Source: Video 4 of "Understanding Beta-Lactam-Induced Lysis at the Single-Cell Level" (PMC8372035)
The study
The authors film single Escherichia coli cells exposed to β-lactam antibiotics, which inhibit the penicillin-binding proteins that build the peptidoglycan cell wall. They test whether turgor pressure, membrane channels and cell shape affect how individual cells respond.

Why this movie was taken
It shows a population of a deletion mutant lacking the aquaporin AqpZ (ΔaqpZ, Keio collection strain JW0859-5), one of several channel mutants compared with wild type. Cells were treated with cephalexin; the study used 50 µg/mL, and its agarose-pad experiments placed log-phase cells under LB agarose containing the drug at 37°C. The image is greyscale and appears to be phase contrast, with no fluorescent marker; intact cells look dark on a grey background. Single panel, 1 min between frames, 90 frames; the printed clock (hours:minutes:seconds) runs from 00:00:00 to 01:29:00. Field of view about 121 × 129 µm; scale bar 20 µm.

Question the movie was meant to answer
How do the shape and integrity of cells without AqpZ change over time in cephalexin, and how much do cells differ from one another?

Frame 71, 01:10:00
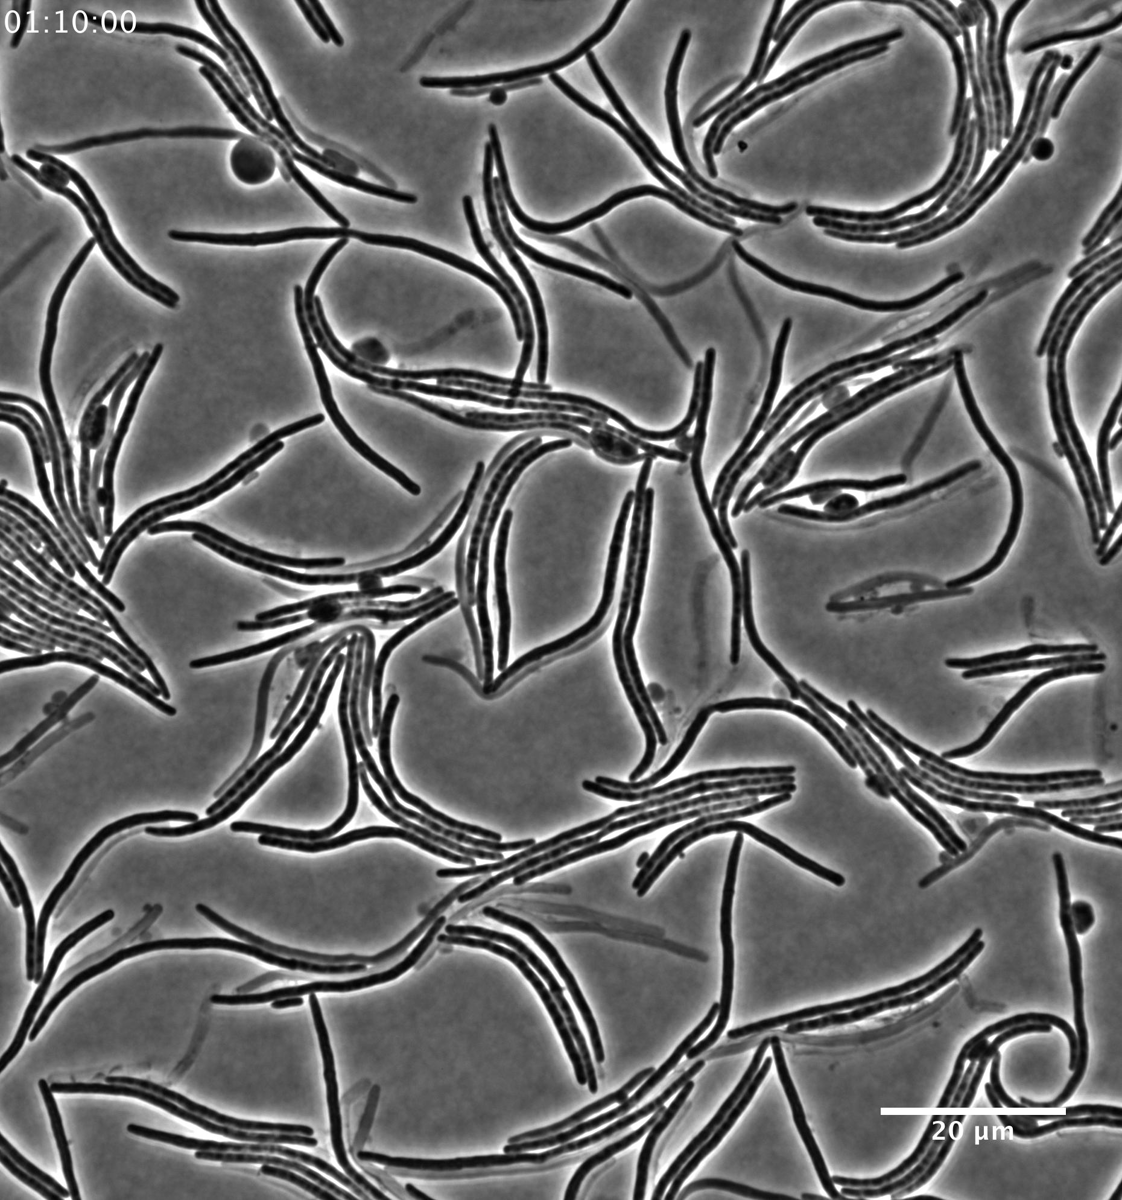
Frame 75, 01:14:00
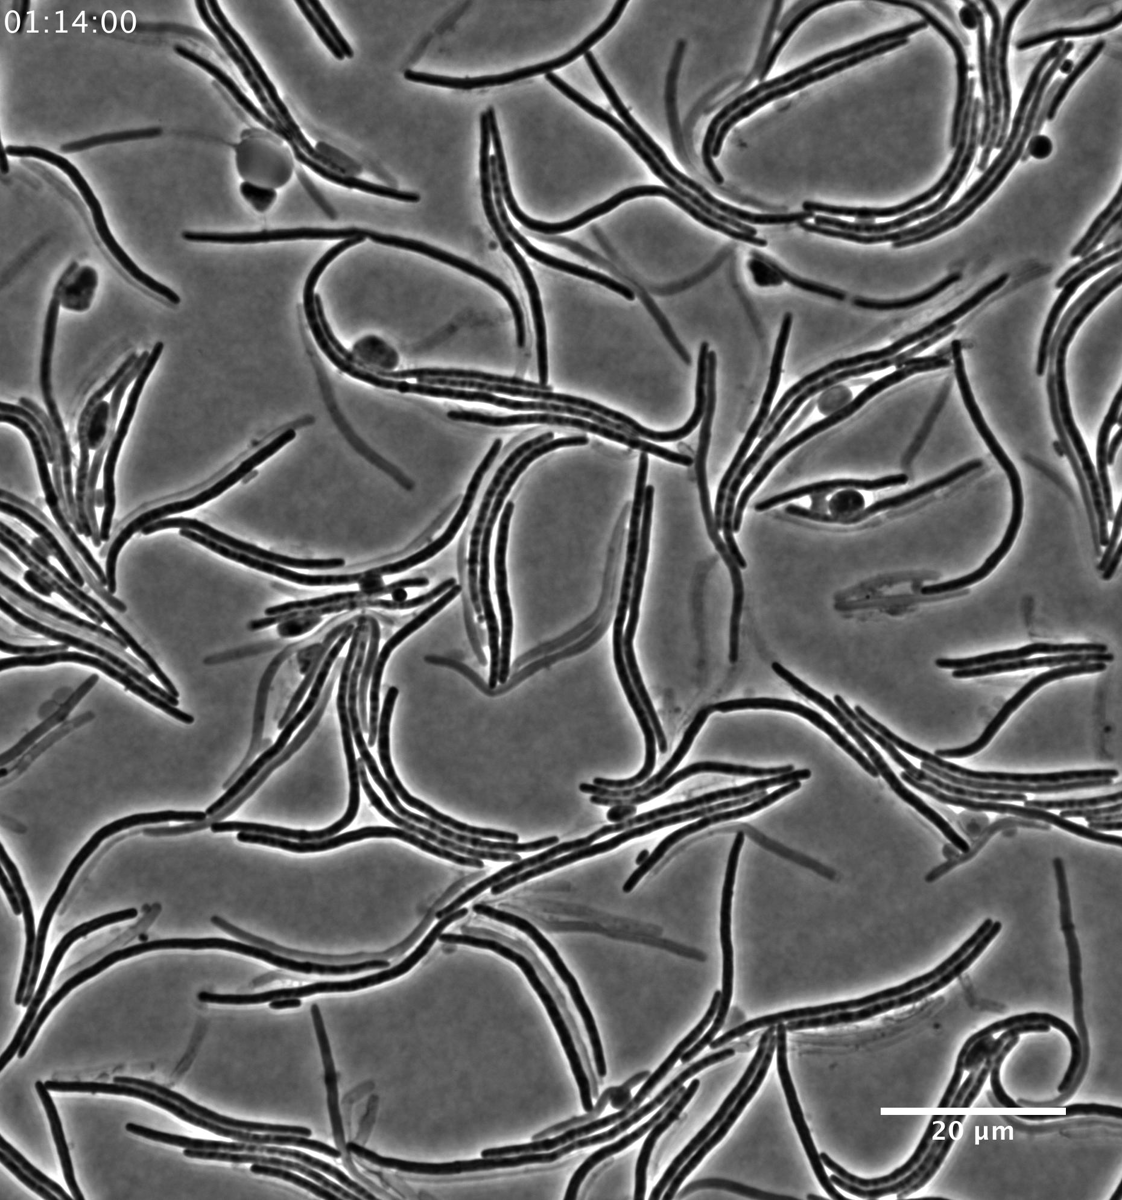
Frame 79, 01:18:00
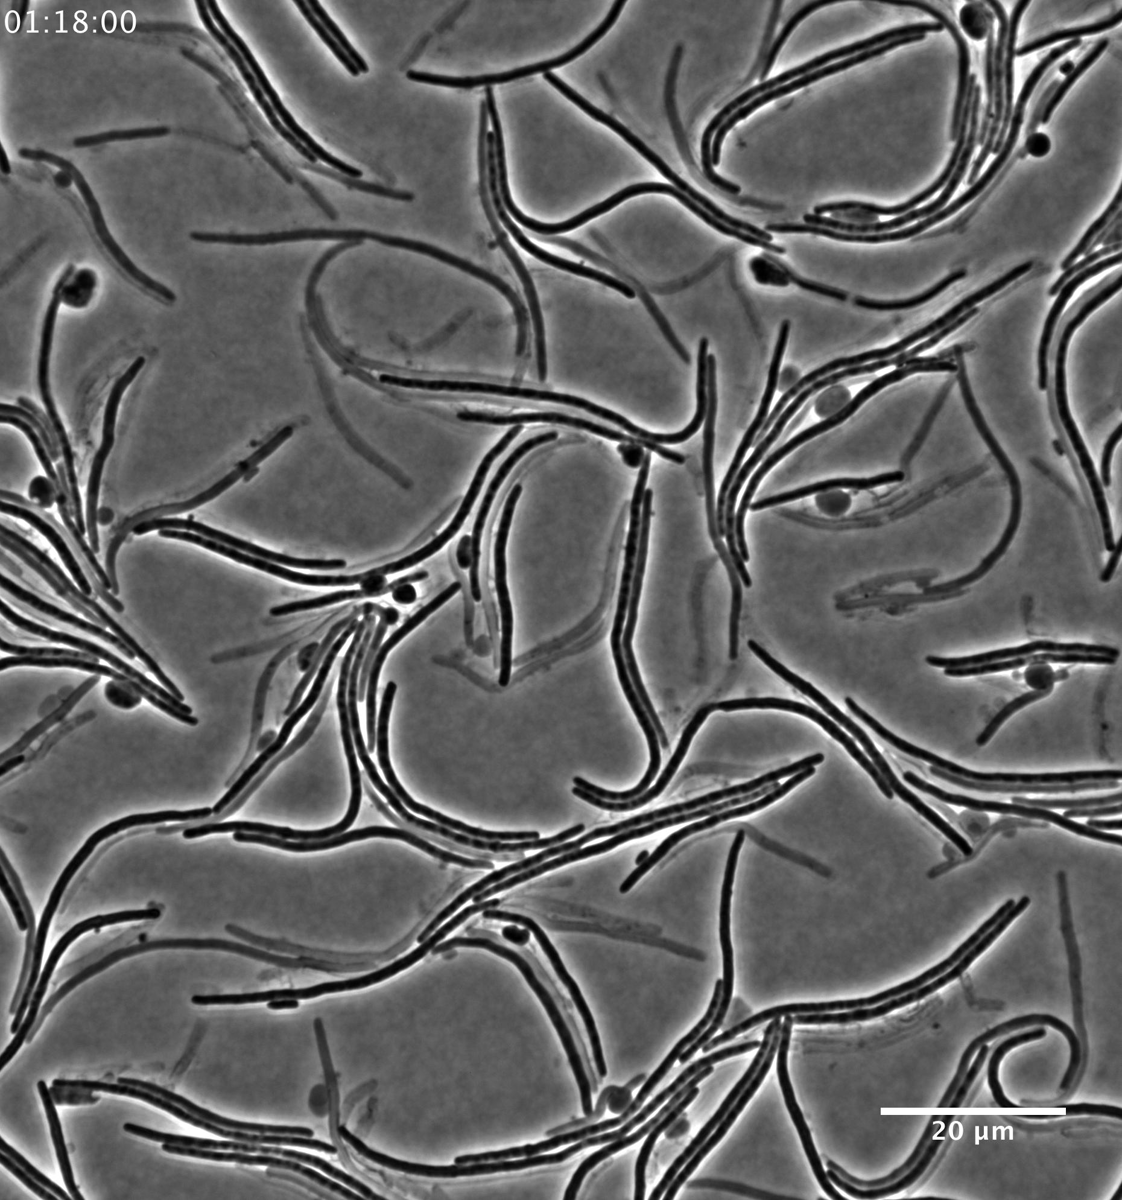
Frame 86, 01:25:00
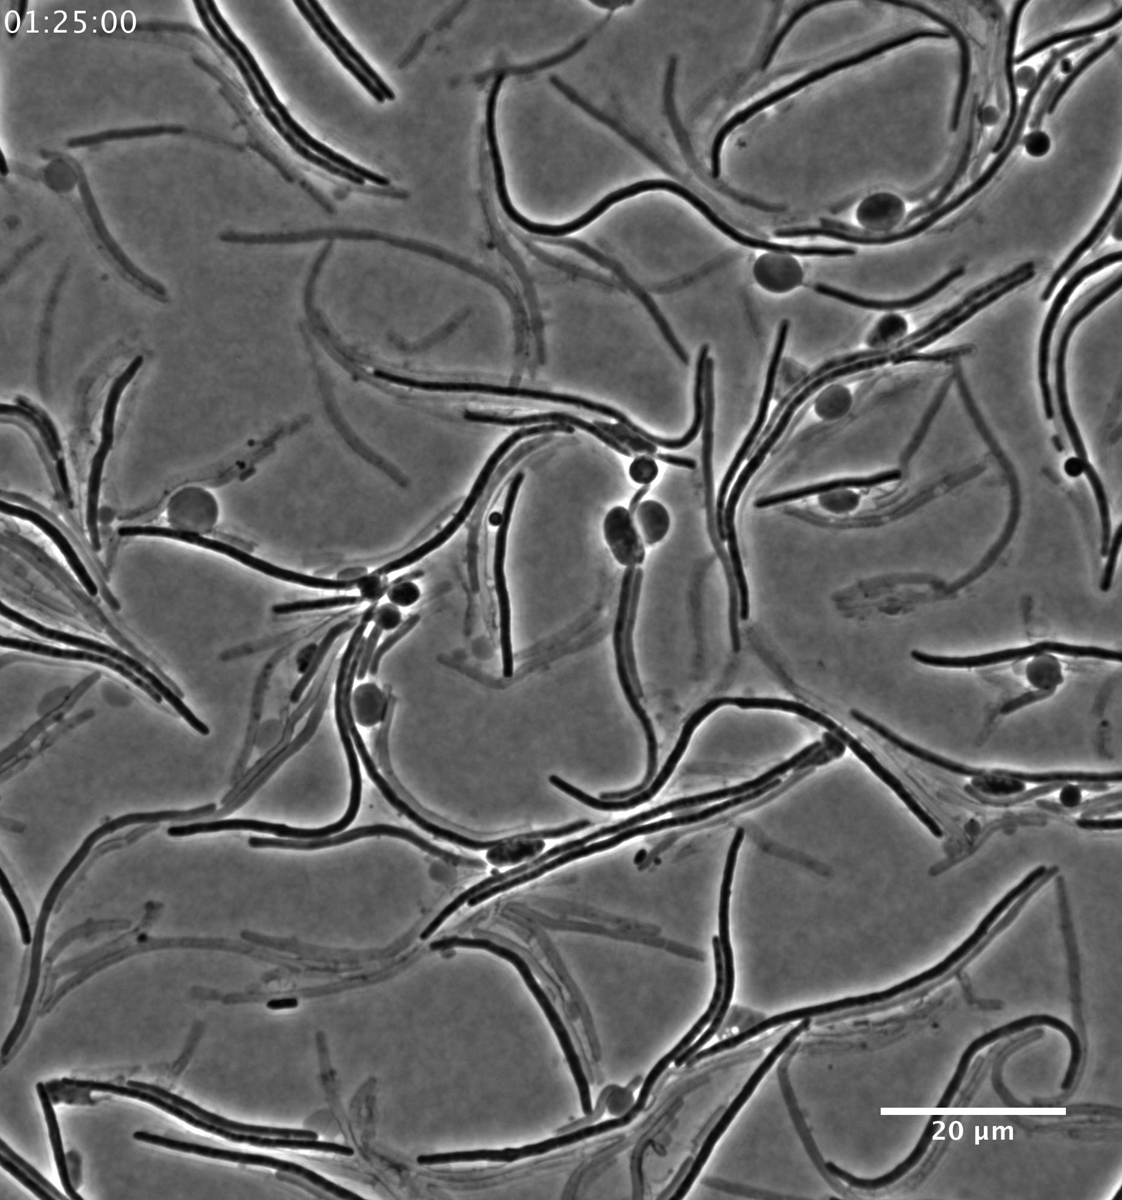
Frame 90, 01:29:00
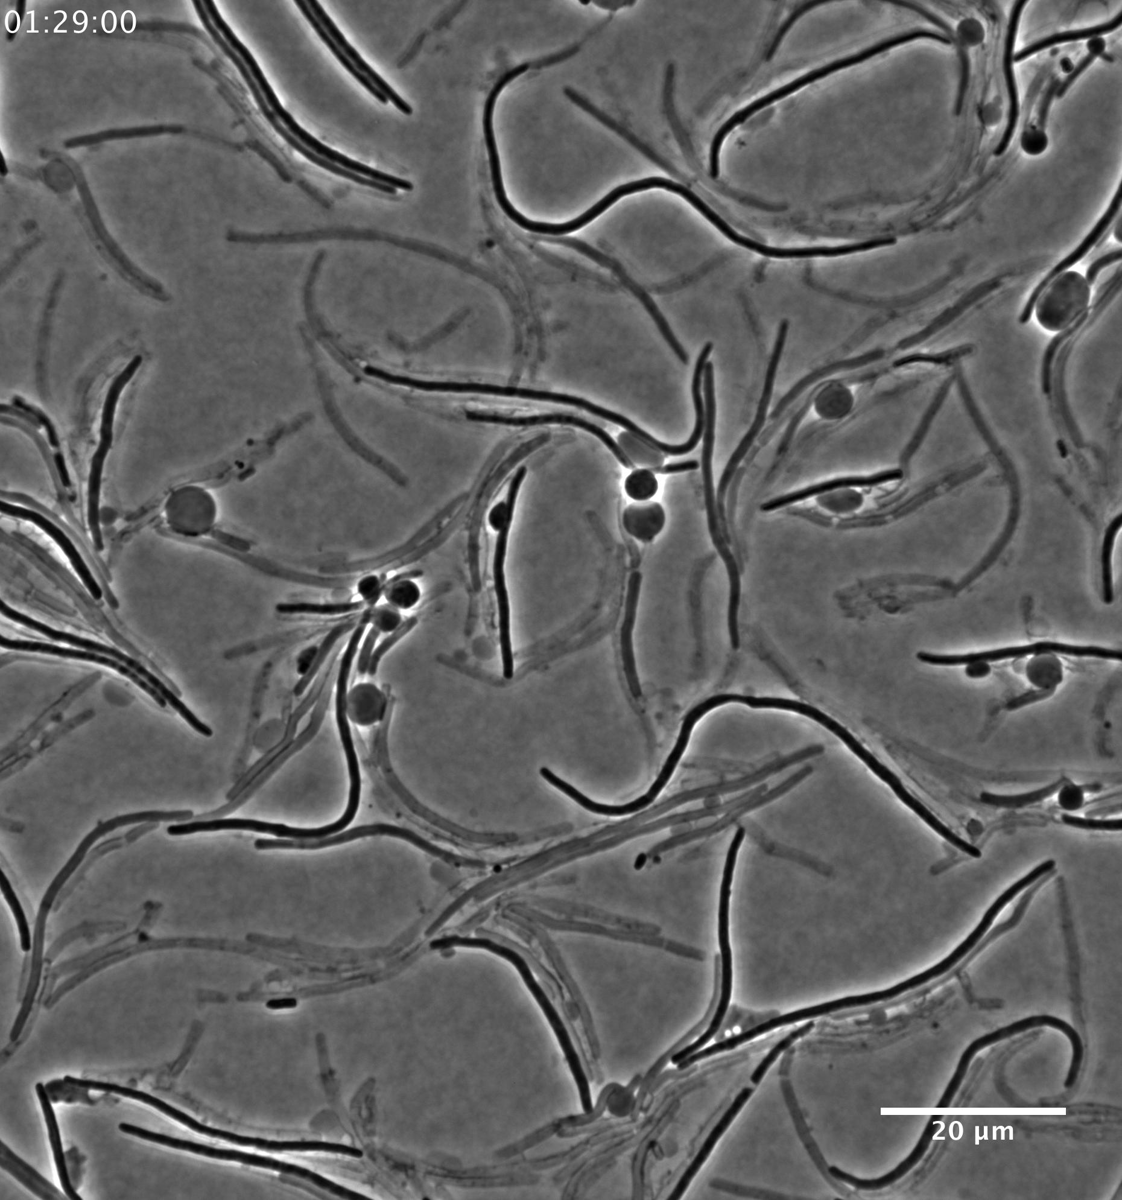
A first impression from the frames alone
Two adjacent filaments bulge at the same position along their length within about a minute. Seen: a body emerges by 79 min and a second by 80 min. At frame 82 they sit side by side at nearly the same level on the two rods, though each filament is tens of micrometres long. Inference: if weak sites failed independently, such a match in place and time would be uncommon. The cells may be sisters with matching division-site positions and similar damage. Alternatively, the first bulge may have bent, squeezed or exposed the neighbour's wall and triggered the second failure. The two bulges then follow different courses, which suggests separate cytoplasms.

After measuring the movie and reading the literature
Side-by-side filament bulges: probably a chance match
In one pair of touching antibiotic-treated bacteria, both cells bulged at about the same level within about two minutes, but small nubs on both and early decline in one came first, and this was the only such close pair among 53 bulges, no more than chance predicts.

Two tests this claim needs were not run: matching of bulge positions along touching filaments against a shuffled control, and sisters against non-sisters. What follows concerns one pair and the timing of nearby bulges only.

Cephalexin turns E. coli into filaments that push a membrane bulge through the weakened wall and lyse. The first reader saw two touching filaments with bulges side by side at frame 82 and asked whether one set off the other, or whether sisters share weak sites.

The sight is real. Two cells are involved: each lobe joins its own rod, the right rod is pale by frame 82, the left stays dark until about frame 89. The large left body appears at frame 80, the right ball at 81 and its large sphere at 82. The final bodies are centred within about 4 px along the rods, a close match.

The starts match less well. By eye, a nub sat on the left cell from frame 76 and on the right from frame 78, about 3.9 µm apart; my intensity boxes do not settle those onsets. In each cell's own coordinates they lie near one quarter and one tenth of its length, so they do not look like the same division site. The right cell had also stopped elongating by about frame 69 and paled from frames 73-74. A ball beside its lower part at frames 69-72 may have been an earlier bulge, but ownership is unproved.

Is the timing unusual? Of 53 hand-picked bulges, one pair lay within 50 px and two frames: this one. Shuffled times gave about 2.5, and at least one in 94% of shuffles. Movie 5 had none among 28 bulges, with few close pairs to test. The detector undercounts the closest pairs and power was only 0.5-0.8.

Some measurements lean the other way. A first lysis test showed strong synchrony within 24 px in all three movies; I set it aside because fragments of one filament count as neighbours, without proving that explains it all. The side-by-side version showed no significant excess, but Movie 5 leaned towards synchrony (p=0.07) and the main result has a short-lag gap I cannot fully explain. The right nub also enlarged only after the left bulge opened, so hastening stays possible (15%).

In the passages, Figures 1 and 3, and supplement text I read, the source paper reports no neighbour timing or bulge position. A related paper ties lysis to each cell's own elongation.

Conclusion: probably a coincidence during mass lysis (65%). Neither a trigger nor matching sister sites is supported; neither is fully excluded.

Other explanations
1. Mechanical hastening by the left bulge, about 15%. For: the right nub goes from small (frame 80) to ball (81) to large sphere (82) after the left bulge, and the right tip bends at 81. Against: right nub visible by eye at 78-79, on the side away from the left cell; growth arrest and paling earlier; nearby bulges not paired in time. Cause untested.
2. Sisters with matching sites, about 10%. For: parallel and touching from frame 1. Against: nubs at about 0.1 and 0.25 of length, not homologous. Sisterhood cannot be tested: no division is seen.
3. Shared local cause (local lysate, or the third bulge pressing on the left tip from frame 76), about 8%. Not tested. Main-movie lysis segments that were near but not touching showed slight same-frame synchrony (0.052 vs 0.034), which would fit.
4. One cell with two lobes, about 2%. Against: separate rods and fates.

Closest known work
PMC8372035 (opened) is nearest: same movie, same bulge-swell-lyse sequence in single cells. Left as new: only the description of one touching pair bulging together, with no shown cause.
PMC10333910 (opened for keywords): E. coli filaments under β-lactams accumulate damage with elongation until they bulge and lyse. Same: each cell's own history can set failure time. Differs: no bulge pairing in the passages read.
PMC7082316, PMC9111525, PMC12081710 (openings only): delayed lysis, envelope integrity, bulge-driven lysis; no neighbour effect mentioned there.
Six searches returned no report of paired bulging in touching filaments. Yao et al. 2012 and Chung et al. 2009 did not come up and were not read.

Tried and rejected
- First lysis-segment test went against my reading: within 24 px, fraction with |dt|<=1 was 0.244 vs 0.101 (main), 0.25 vs 0.087 (Movie 1), 0.279 vs 0.106 (Movie 5), all p<0.001. At 24-60 px: main 0.194 vs 0.100 (p<0.001), Movie 5 0.153 vs 0.105 (p=0.048), Movie 1 none; main 60-150 px same-frame 0.047 vs 0.034 (p=0.001). Set aside because fragments of one filament count as neighbours; I judged this from the method and did not prove it explains all of the excess.
- Side-by-side version: main 48 pairs, |dt|<=1 0.021 vs 0.098; Movie 1 14 pairs, 0.071 vs 0.086; Movie 5 28 pairs, 0.143 vs 0.106 (p=0.34), but same-frame 0.107 vs 0.034 (p=0.07) and |dt|<=4 0.429 vs 0.286 (p=0.07), leaning to synchrony. The main result has an unexplained gap at short lags and a pile-up at 4 frames, probably de-duplication, so it is weak evidence either way.
- Automated bulge detection mistook parallel rods for bulges; main and Movie 5 were hand-picked from crops, unblinded.
- Right-filament width was too noisy; its ball readout caught the rod.
- Division-site mapping: not possible, no division seen.

